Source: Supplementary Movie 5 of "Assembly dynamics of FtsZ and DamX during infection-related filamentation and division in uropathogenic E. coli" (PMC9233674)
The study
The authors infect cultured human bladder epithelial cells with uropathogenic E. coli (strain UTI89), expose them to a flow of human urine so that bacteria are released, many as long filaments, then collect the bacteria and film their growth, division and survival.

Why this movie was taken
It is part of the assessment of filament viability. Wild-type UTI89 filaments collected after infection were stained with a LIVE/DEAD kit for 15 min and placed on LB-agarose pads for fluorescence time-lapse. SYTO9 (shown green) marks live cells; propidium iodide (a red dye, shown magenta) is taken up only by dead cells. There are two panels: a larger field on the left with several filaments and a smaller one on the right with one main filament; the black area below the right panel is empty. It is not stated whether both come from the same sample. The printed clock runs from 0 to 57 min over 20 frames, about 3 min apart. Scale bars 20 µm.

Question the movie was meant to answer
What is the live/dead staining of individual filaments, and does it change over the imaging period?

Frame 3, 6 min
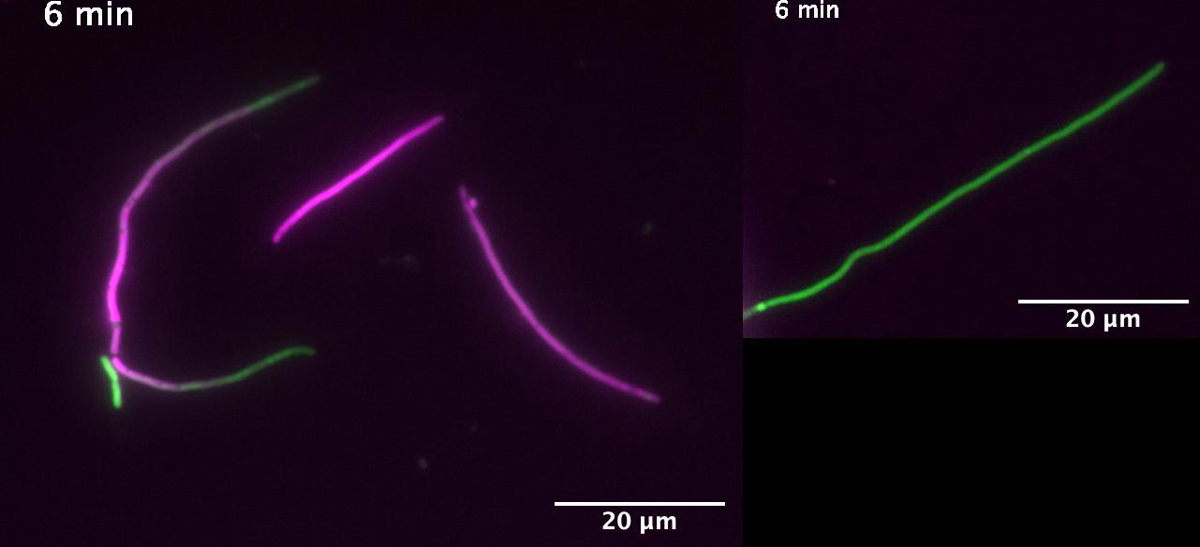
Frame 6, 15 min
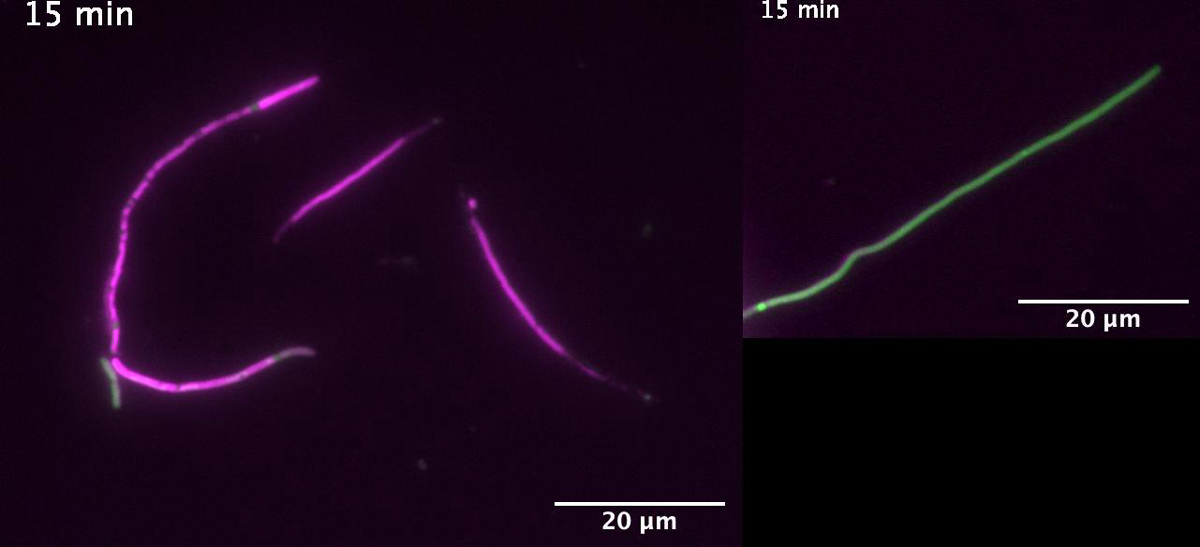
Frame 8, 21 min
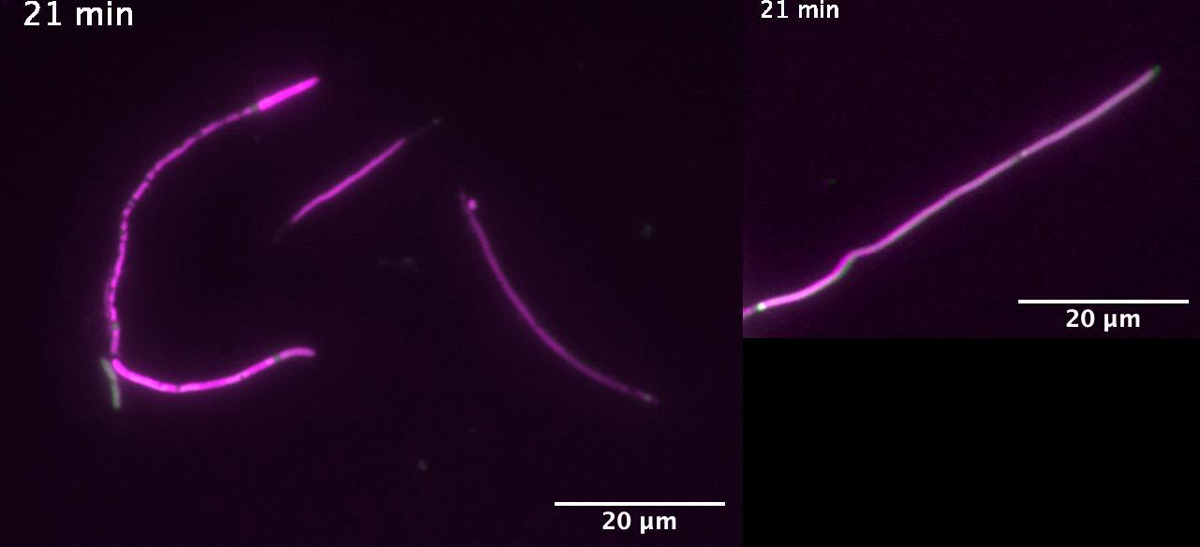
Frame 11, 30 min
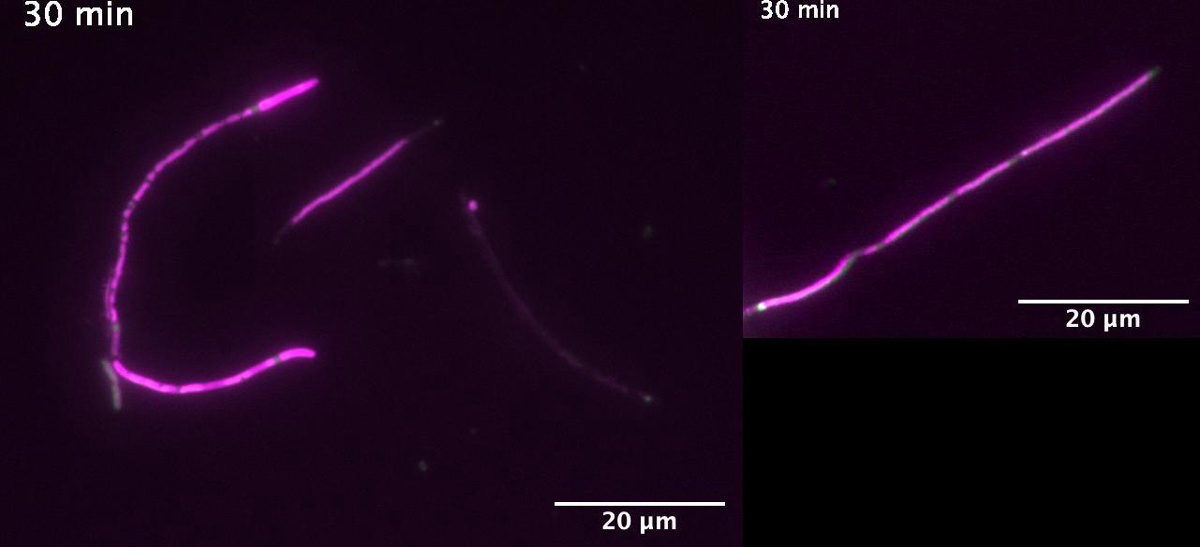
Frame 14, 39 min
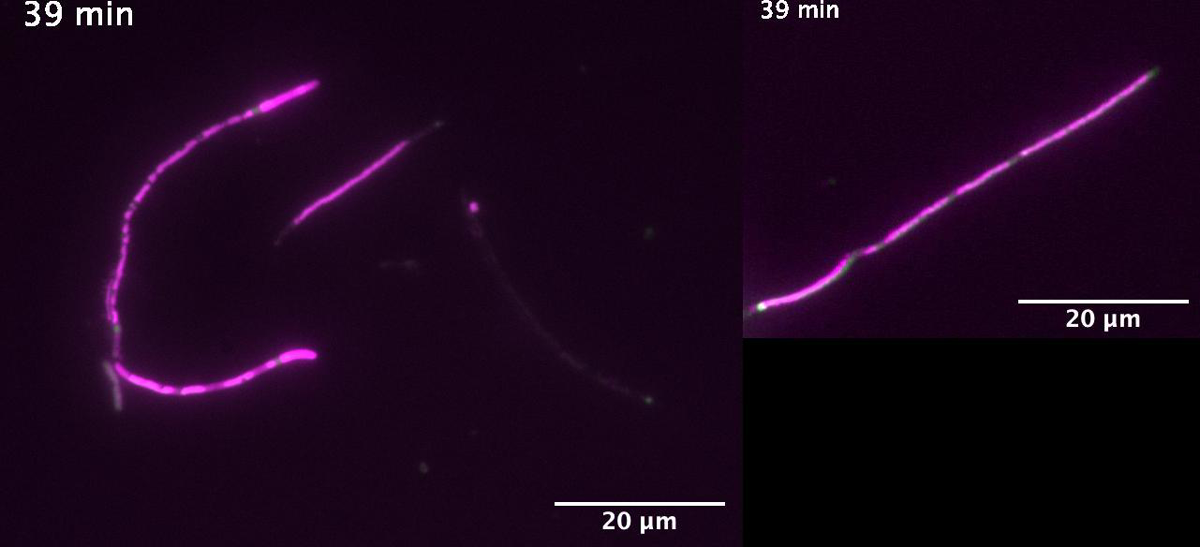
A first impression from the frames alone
Terminal segments of a few micrometres behave separately from the filament body. Both tips of the curved filament gain propidium after the adjoining arm, across a sharp gap, and become brighter than it. Both ends of the 24 µm filament lose stain as blocks while its core stays bright. Four ends in two filaments therefore share one feature, a sharp boundary a few micrometres from the pole. Division near the poles of filaments is known in E. coli, so these could be daughter cells that are already sealed off but not released. The notes discuss the filaments separately and do not link their ends.

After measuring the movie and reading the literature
Some filament tips may be separately sealed cells
In one dying chain of bacteria both outer ends (2 of 7 filament ends visible in this movie) took up the death dye later than the body across a narrow gap, as nearly finished daughter cells would, but both ends of a second filament faded together with its middle.

No septum marker exists for these filaments, and two tips are too few for a length test, so the proposed cause remains untested. What is seen supports only half of the finding: 2 of 7 visible ends, both on one curved object.

In that object propidium enters near the lower-left junction by 3 min and spreads along both arms as a gradient. About 8 um from the upper tip and 4.5 um from the lower it meets a step larger than elsewhere on the arm (0.55 against 0.15 +/- 0.08, upper, frame 3; 0.78 against 0.19 +/- 0.09, lower, frame 4). Onset is later beyond it. A dye-poor gap up to about 1 um wide stays near the same place, and both tips end brighter than their neighbours. An internal gap in the lower arm does not delay dye, which favours a barrier over a mere DNA-free stretch.

Some measurements go the other way. The upper step is not distinct in frame 2. In lower frame 3 the internal gap has the larger step. The upper tip fills unevenly, and the lower gap moves by about 0.7 um. Other sharp gaps lie near the junction, so the feature is not purely terminal and the object may be two abutting cells or a chain. A septum, complete or nearly so, is the best inference, at about 65%.

The second filament does not match (0 of 2 ends). Its 3 um ends fade together, and the middle fades over the same minutes and stops with them, without a dark gap. Loss of mobile stained material from one permeable filament is simpler. A third filament partly regains stain at a dimmed end, so sharp end-loss need not mean a seal.

Movie 1 gives one independent event. Constrictions appear, the body bursts by frame 24, the next segment is lost by frame 25, and a terminal piece of about 4 um keeps GFP for the last 20 min (frames 24-25 by eye). Its viability was not tested. Movie 4 shows no surviving tip; Movie 7 shows polar shedding without death.

The source reports polar pinching-off, newborn cells of 4.66 +/- 2.32 um and green-to-magenta filaments, and Fig. 1e shows a green polar piece on a magenta body. The passages read do not describe segment-wise dye entry. Separate fates after septation are expected, so this is a new case of a known kind. A membrane or FtsZ/DamX marker with propidium in many filaments would decide it.

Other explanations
1) Nucleoid-free zone without a septum in the curved object (about 20%): fits the PI-poor gap and the later fragmentation; against, no onset jump at the 9 um gap; for, that same gap has the larger step in frame 3. 2) Diffusion front simply reaching the ends last (about 10%): fits the body gradient and the graded upper tip; against, the localized step and the tips becoming brighter than the body. 3) Display, focus, bleaching or drift (about 5%): saturation hides peaks, but steps occur at unsaturated levels in frames 3-5 and drift was corrected. 4) Sealed daughters at both ends of the 22 um filament (about 25%): sharp edges 3 um from each pole fit; synchronous loss at both ends and in the middle speaks against independence. 5) One common cause for all four ends, as proposed (about 15%): one object gains late across a gap, the other loses in step without one. Third filament: one end dims over about 12 um, then partly regains stain (27 to 46 while the middle falls 132 to 73, frames 6-8), so sharp end-loss does not need a permanent seal.

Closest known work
PMC9233674 (source) is the nearest paper and the only one opened: same filaments, polar division, newborn lengths, live/dead staining and the green polar piece of Fig. 1e. Left as new: the delayed PI entry at two tips of one object. Seen only as search abstracts, NOT opened, so no claim rests on them: PMC5509375 and PMC6338858 (LL-37 permeabilization of E. coli), PMC9839882 (antibiotic filaments with asymmetric division), PMC12663178 and PMC5007472 (PI kinetics in single cells). Six searches returned no report of staggered PI entry along UPEC filaments; coverage is limited. That a finished septum makes independent compartments is established general knowledge.

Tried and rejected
First automatic traces missed the lower arm, right and core filaments; redone, but the right-panel trace keeps a spurious spur near 45 um and was not used for the boundary claim. 'All gaps delay dye' rejected (9 um gap). 'Upper tip fills from the boundary side' undecided: red is uneven, but so is green. Length match to newborn cells rejected as too broad. The claim that boundaries occur only at tips rejected. In Movie 1 a fixed threshold found no object in frames 24-25, although the pictures show the piece, so those frames are judged by eye; its 2.8 to 3.9 um thresholded length and rising mask signal are display- and position-dependent and are not evidence of growth. Saturation could not be undone; off-axis signal was used for the core. Onset at other thresholds was not tested.

